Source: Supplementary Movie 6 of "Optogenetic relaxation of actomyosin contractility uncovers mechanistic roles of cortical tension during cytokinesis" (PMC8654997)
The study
The authors build OptoMYPT, a light-controlled tool meant to act on actomyosin contractility in chosen parts of a cell. Blue light makes SspB bind iLID, which is anchored in the plasma membrane (Stargazin-mEGFP-iLID). In OptoMYPT, SspB carries MYPT169, a fragment of MYPT1 that binds the phosphatase subunit PP1c, which can act on myosin light chains.

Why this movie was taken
It is the traction force test in randomly migrating MDCK cells on polyacrylamide gel containing infra-red fluorescent beads; force is calculated from bead displacement. Left: control cell, SspB-mScarlet-I. Right: SspB-mScarlet-I-MYPT169. Both also express Stargazin-mEGFP-iLID. Top: mScarlet-I, showing where the SspB protein is. Bottom: traction force (Pa) in pseudocolour, without a colour bar; warm colours are presumably higher force. Blue rectangles mark the illuminated area, placed on the lamellipodial region (500 ms pulses every 20 s for 30 min). The clock runs 00:00 to 00:50, apparently hours:minutes, about 2 min per frame. Scale bar 20 µm.

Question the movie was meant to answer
Does local blue light change the distribution of the SspB protein or the traction force, and does the OptoMYPT cell differ from the control?

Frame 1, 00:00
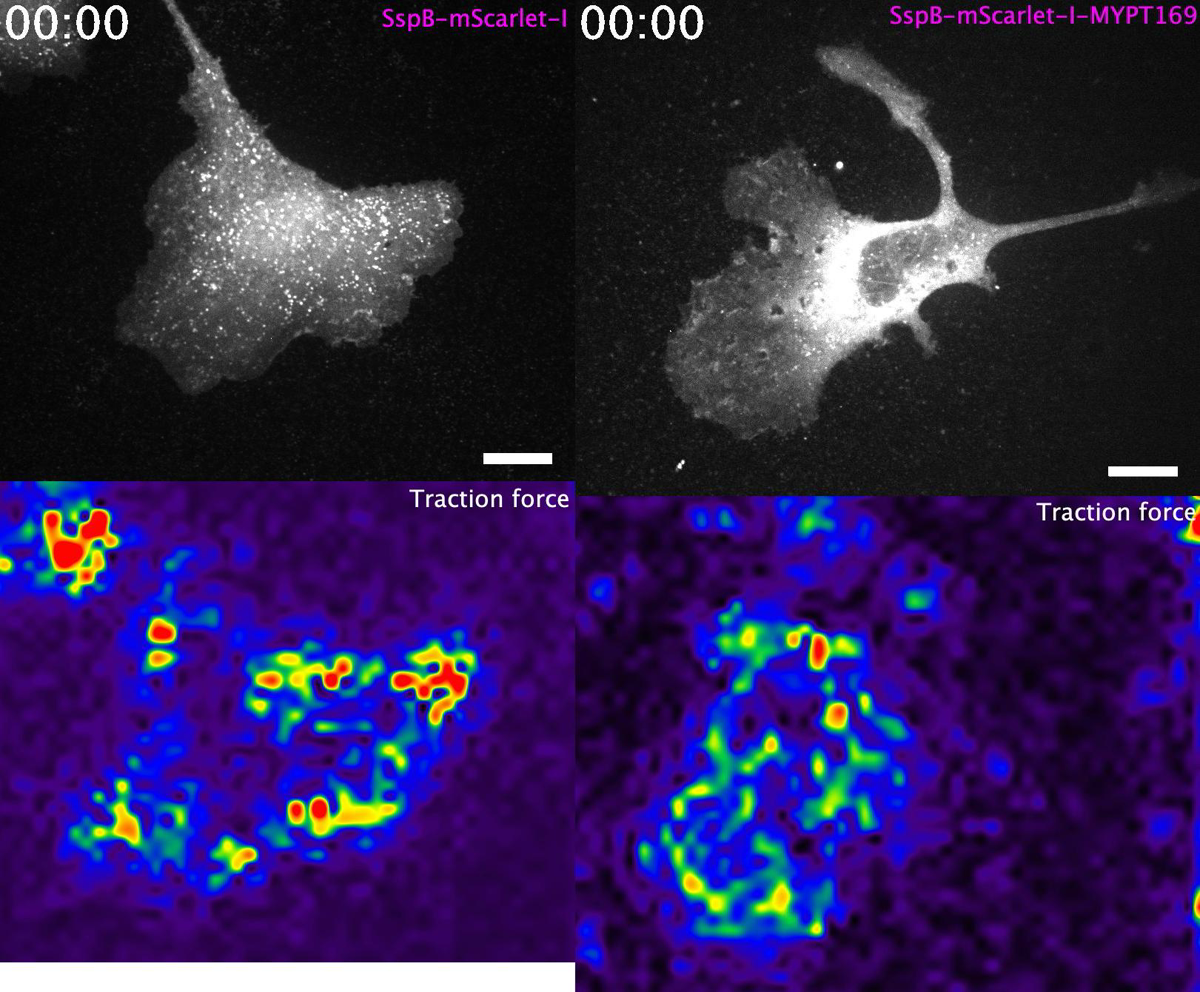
Each migrating MDCK cell grips the gel through integrin adhesions, and myosin II pulls actin against them; the displaced beads report that pull as traction. Myosin II contracts when its regulatory light chain is phosphorylated, and PP1c, guided by MYPT1, removes that phosphate. The experiment asks whether drawing MYPT169, and the PP1c it binds, to the membrane of one lamellipodial region weakens the local pull. SspB without MYPT169 controls for light and recruitment alone.

No illumination box is shown, so this is the baseline. SspB lies through the cytoplasm of both cells with no enriched patch at the lamella, as expected if iLID is still closed. The control also has many bright puncta, perhaps aggregates or vesicles. In the OptoMYPT cell the thick perinuclear region is brightest, partly because it is deeper, and the nucleus is darker, so the fusion is largely kept out of it.

Both cells are already contractile. The control pulls hardest in patches near its edges and at the base of its tail, while the OptoMYPT cell pulls across its fan-shaped lamella and upper lobe, with little traction under its long, thin processes. The OptoMYPT cell has fewer strong spots, but cells vary and the scales may differ, so each cell is best compared with itself.

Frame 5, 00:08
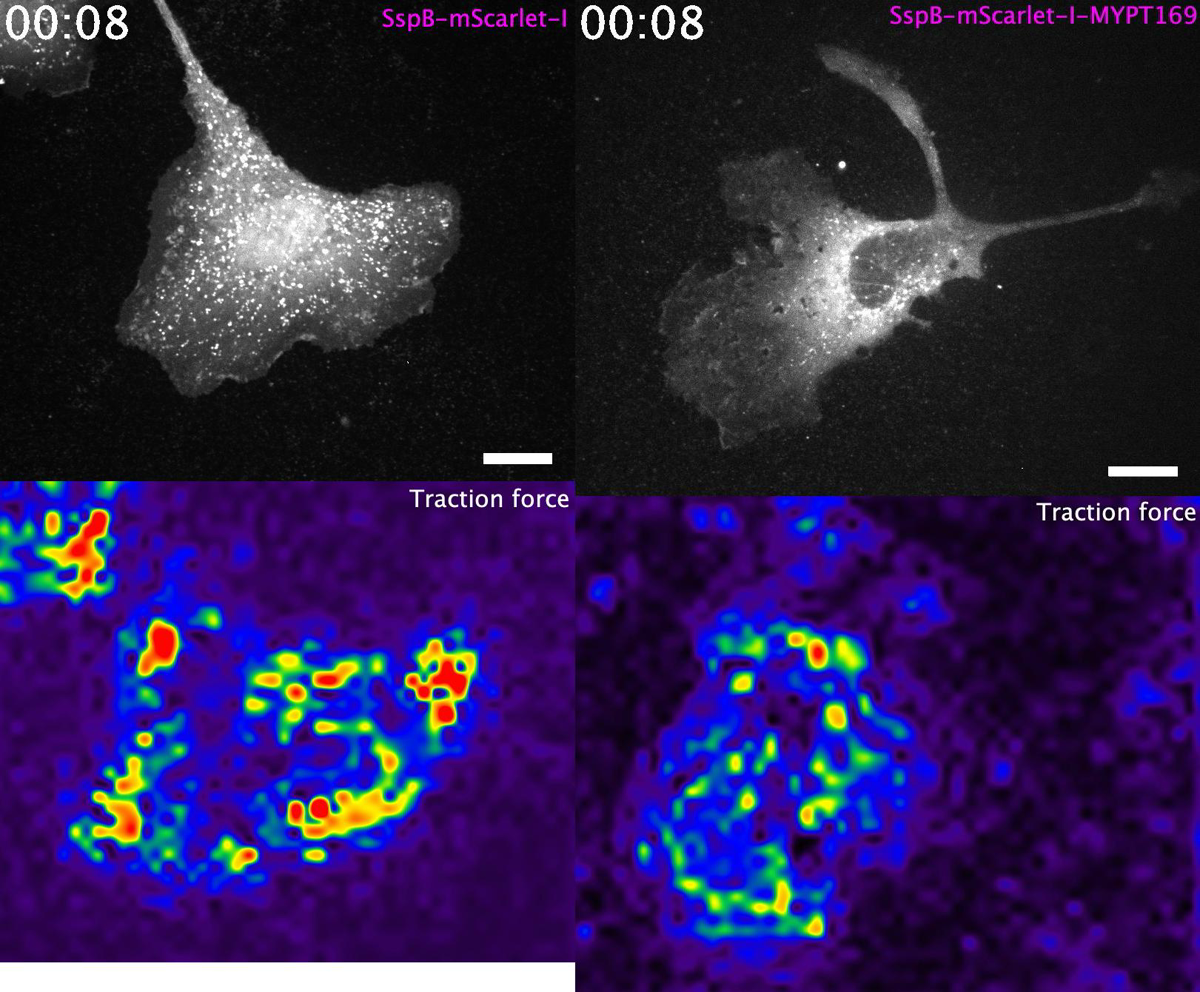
Both cells are still in the dark baseline, with no illumination box yet, and they keep remodelling as migrating cells do. The OptoMYPT cell steadily draws in its short side process to a thin stub, while the part of its fan-shaped lamella nearest the upper lobe advances by about 6 µm and its lower tip stays put. Actin assembly probably drives the front, with contraction or loss of adhesion withdrawing the process.

The main traction sites persist, suggesting that the same adhesions stay loaded for minutes. Even so, force is not constant: the control strengthens its pull at the base of the tail and along the adjoining edge, while the OptoMYPT lamella loses about half the area of its strongest sites and the rest of that cell holds steady. With no light marked, this local weakening is best read as spontaneous, and any effect of MYPT169 would have to exceed it.

SspB gains no lamellar patch in either cell. The OptoMYPT signal fades throughout the cell, most obviously around the nucleus, while the control brightens somewhat, so bleaching or focus drift is likely and neither change is recruitment.

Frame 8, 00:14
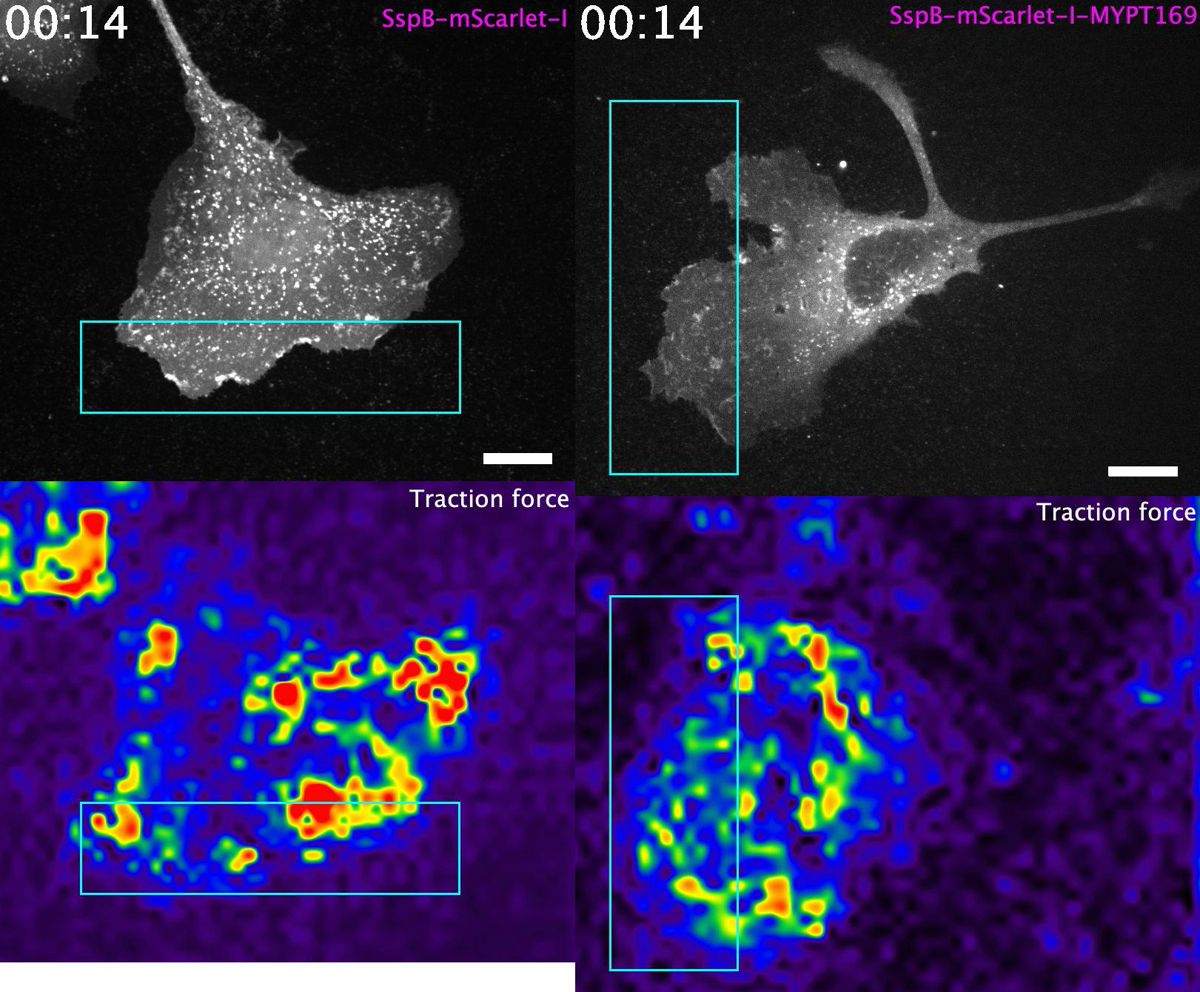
Blue light now opens iLID in the illuminated lamellae, and SspB moves from the cytoplasm onto the local plasma membrane in both cells. Between 00:10 and 00:14 the lit lamella nearly doubles in signal while the cell centre dims. Opposite changes within one cell argue for redistribution rather than bleaching, although the OptoMYPT centre was already dimming in the dark. The OptoMYPT lamella just behind the box also brightens by about a quarter, so some MYPT169 probably binds beyond the light through scatter or diffusion. The brightest control margins are probably ruffles, where folded membrane stacks more bound SspB.

The OptoMYPT cell first pulls harder, not weaker. At 00:12, the first frame with the box, traction jumps across the lit lamella, the upper lobe and the unlit inner side together; the area of strong pull almost doubles and stays high at 00:14. Nothing in the dark baseline changed so abruptly. Myosin dephosphorylation should do the opposite, so a brief response to light or a chance contraction of the whole cell are the likelier guesses. The control shows no jump with light; its stronger pull along the edge of the box had already risen at 00:10.

The lit OptoMYPT front pushes out a small pointed protrusion, about 4 µm in 4 min, where the tip had barely moved in the dark. Recruitment also makes thin edges easier to see, so part of this gain may be visibility.

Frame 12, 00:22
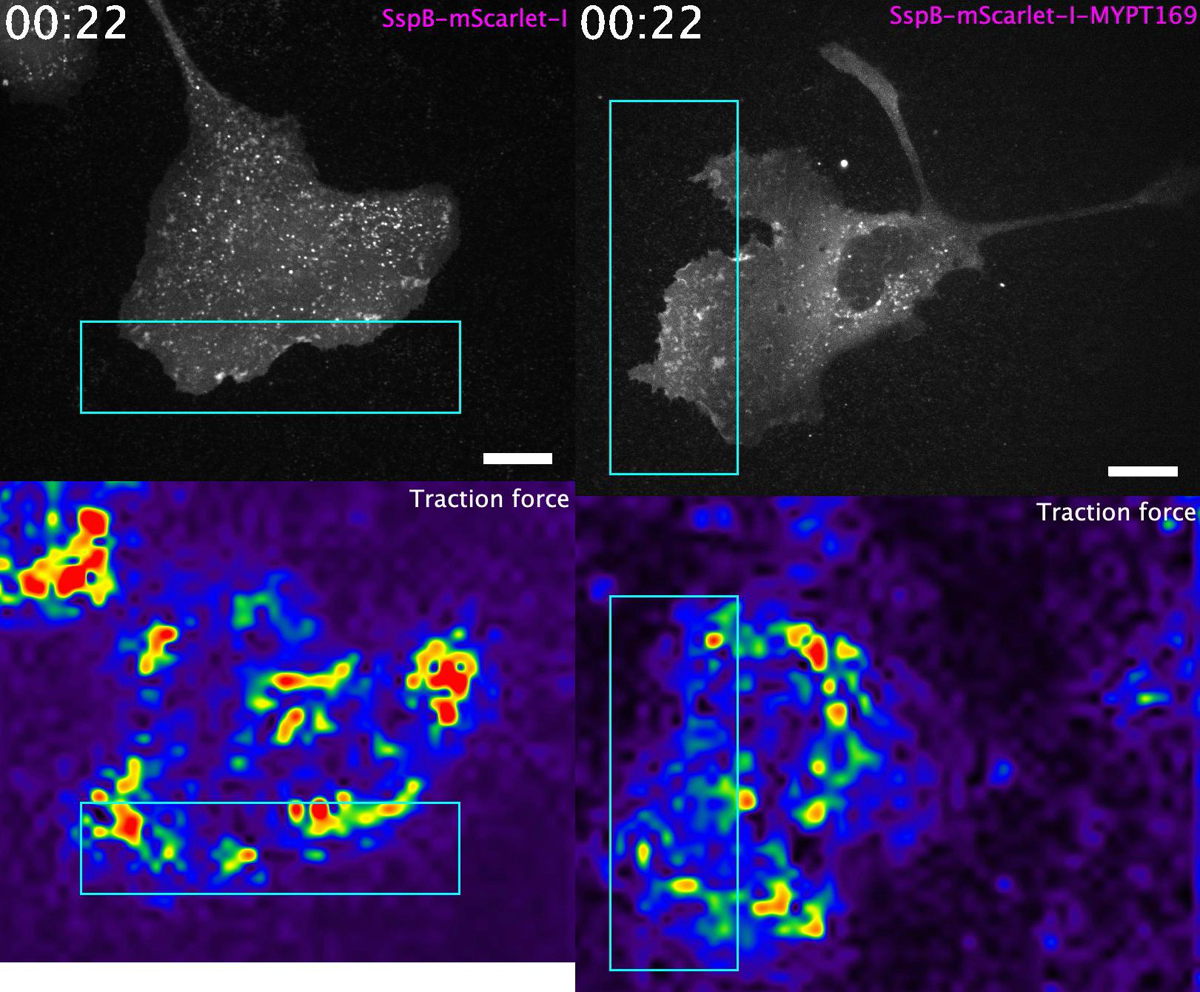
The OptoMYPT cell gives up the extra pull it gained when the light came on. Between 00:14 and 00:22 traction falls in the lit lamella and on the unlit inner side alike, and by 00:22 both sit slightly below their pre-light averages. Strong sites thin out somewhat more in the lit lamella, leaving a few isolated ones, while several unlit sites shrink but persist. That hint would fit PP1c gradually dephosphorylating myosin light chain after recruitment, but the mere end of a cell-wide transient would look much the same, and neither phosphorylation nor PP1c is seen here.

MYPT169 keeps accumulating: at about 00:18 the lit lamella matches the thicker unlit lamella behind it and then exceeds it, now in a coarser, patchy pattern. The small point at the front lengthens until 00:16, then holds, and the upper lobe throws out a thin finger by 00:18 that partly withdraws. Weaker contraction may oppose actin-driven protrusion less, and another lit OptoMYPT cell in this study also grew pointed protrusions while its control front changed little.

The control also loses force, notably along the edge of the box by 00:18, but it weakens near the unlit base of the tail too and keeps a strong lit site at the opposite corner, so spontaneous remodelling could explain it. Control SspB dims throughout the cell, as it does in the neighbouring cell, probably from bleaching or focus, but its enrichment over the adjoining lamella holds.

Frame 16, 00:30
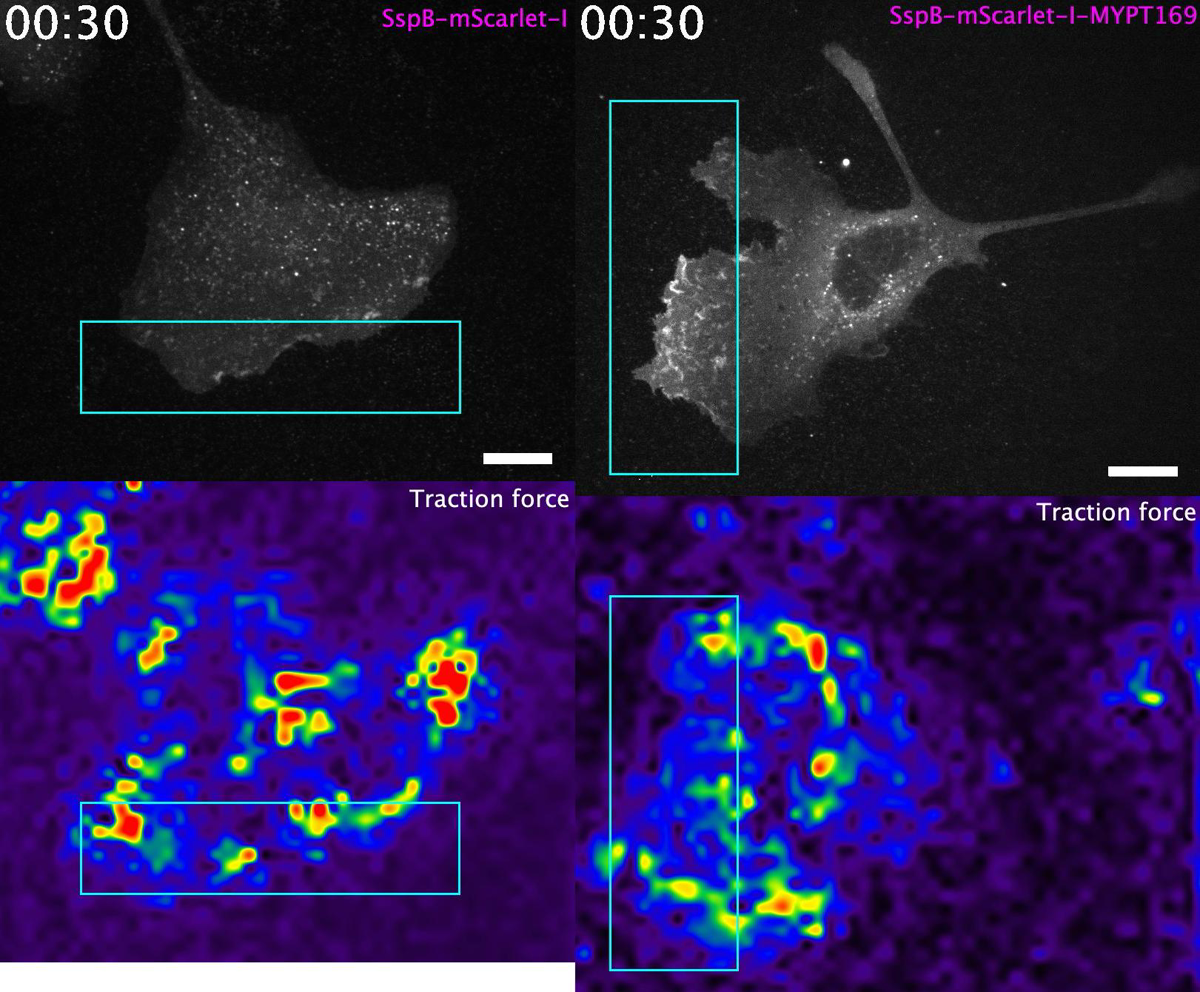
The lit front of the OptoMYPT cell now ruffles rather than advances. From 00:26 its margin gathers into bright curved folds carrying MYPT169, while the pointed tip draws back by about 1 µm. Actin-driven membrane that fails to attach firmly to the gel could fold up like this; in fibroblasts, blocking myosin II turns attached lamellipodia into loose ruffles (PMC3396643), so weaker contraction may contribute. Stacked membrane also exaggerates the apparent recruitment. The lit upper lobe spreads modestly, and a small fold of membrane appears at the unlit margin beneath the nucleus.

Force recovers a little instead of falling. The lit lamella climbs back to about its pre-light average: the lower front strengthens, and from 00:24 a new site appears at or just beyond the pointed tip, where force reconstruction may spread it past the edge. The unlit inner side changes little overall, with one site strengthening. After nearly 20 min of light and strong recruitment, then, there is no net loss of pull in the lit lamella. If PP1c is acting, other adhesions or kinases must be compensating.

The control keeps its main lit and unlit traction sites, easing a little along the box edge. Its SspB continues to dim throughout the cell, without comparable ruffling.

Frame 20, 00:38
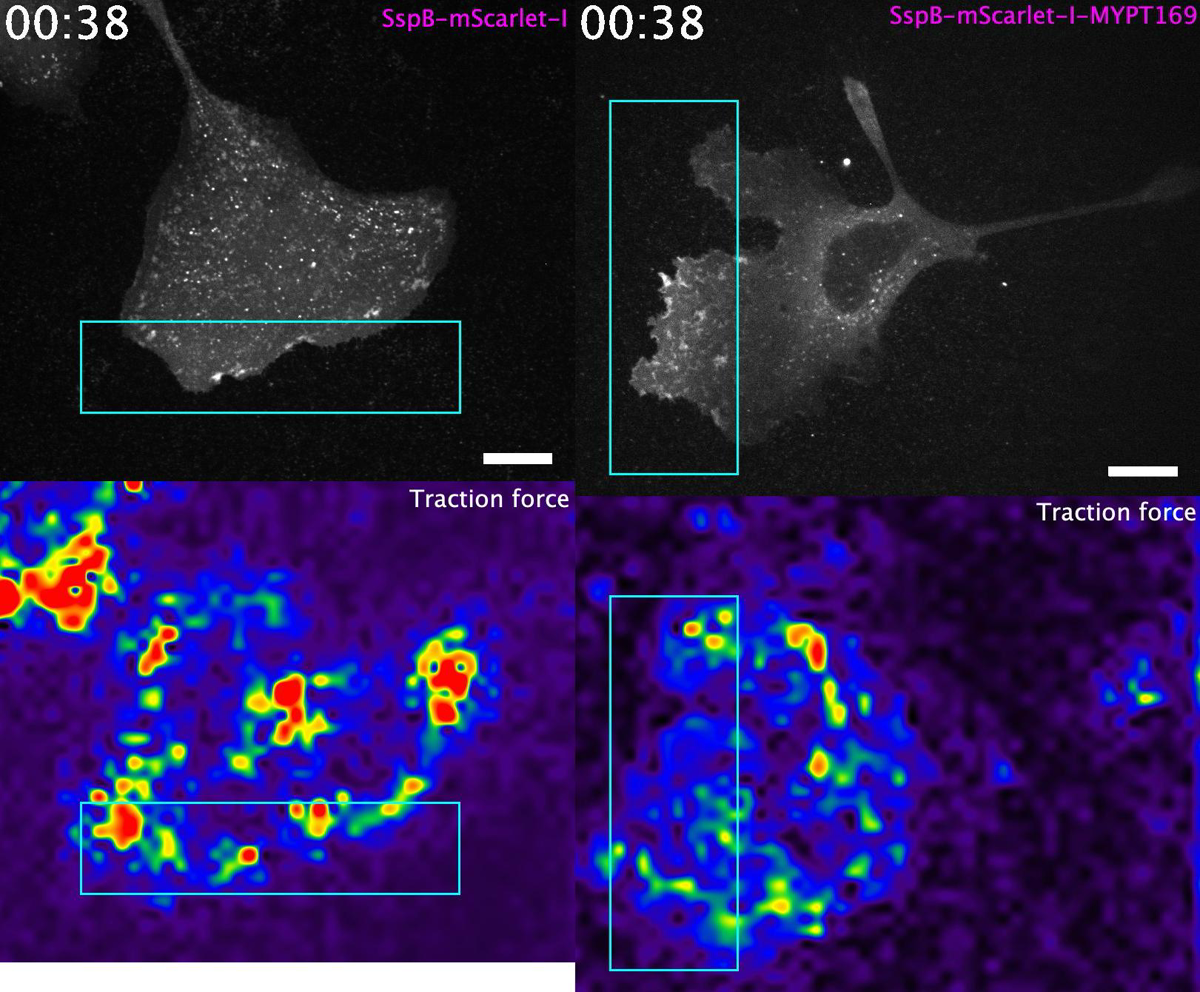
The lit OptoMYPT lamella now weakens while the unlit part holds, the clearest local loss so far. Traction averaged over the lit lamella drops by about a tenth of its pre-light level between 00:30 and 00:38, and its area of strong pull roughly halves: strong sites at the lower front and just behind the box fade to moderate pull. The unlit inner side keeps its strong sites. New moderate sites appear under the trailing side of the cell body, where the unlit margin is spreading a thin membrane sheet, so they may mark new adhesions and part of the load may be shifting rearward. This fits local PP1c activity on myosin, not seen here. The weakening just outside the box could come from membrane-bound MYPT169 diffusing or from changed force balance. The lit upper lobe spreads yet still pulls at several spots, so relaxation is incomplete.

The front's ruffles break into patches and its margin becomes jagged with little net advance, while one long unlit process shortens.

The control keeps its lit sites and pulls harder at its centre, at its lit corner and along one side. Its SspB brightens throughout the cell, as in its neighbour, so its earlier dimming was at least partly focus, since bleaching would not reverse like this.

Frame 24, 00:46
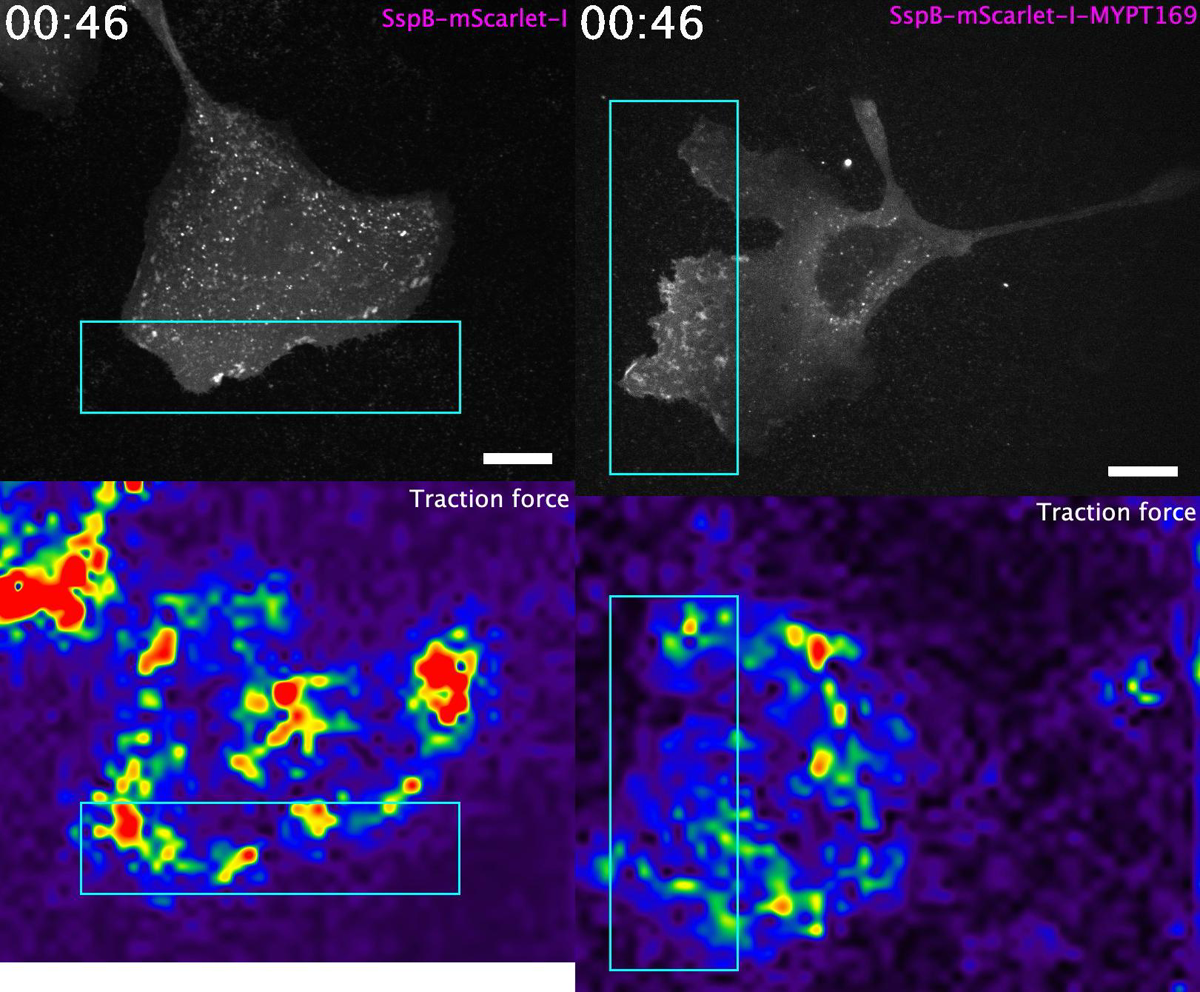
The OptoMYPT cell holds a plateau of weakened but not abolished contraction. Between 00:38 and 00:46 traction barely changes in its lit lamella, at about an eighth below the pre-light average, or in its unlit part, about a tenth below. The averages therefore hardly differ between lit and unlit; what differs is the area of strong pull, down by about 60% in the lit lamella against a third outside, and the lamella was already losing such sites in the dark. Any local effect of MYPT169 is thus modest. The lit upper lobe drops to one moderate site plus fainter ones as it edges outward, while the unlit inner side keeps its strongest sites, so myosin there still works against loaded adhesions. A plateau would fit PP1c balancing kinases that keep rephosphorylating light chain, though neither activity is visible.

MYPT169 remains enriched in the lit lamella. Because iLID releases SspB with a half-time of about 20 s in other cells (PMC10393062), the pulses are evidently still renewing the binding. The ruffling margin rearranges, with only about 2 µm of gain at its lower tip, so lower force has not produced sustained advance. The shortened unlit process keeps retracting, by about 6 µm.

The control retains strong traction inside its box and slowly strengthens at its centre and at its unlit corner under the same light.

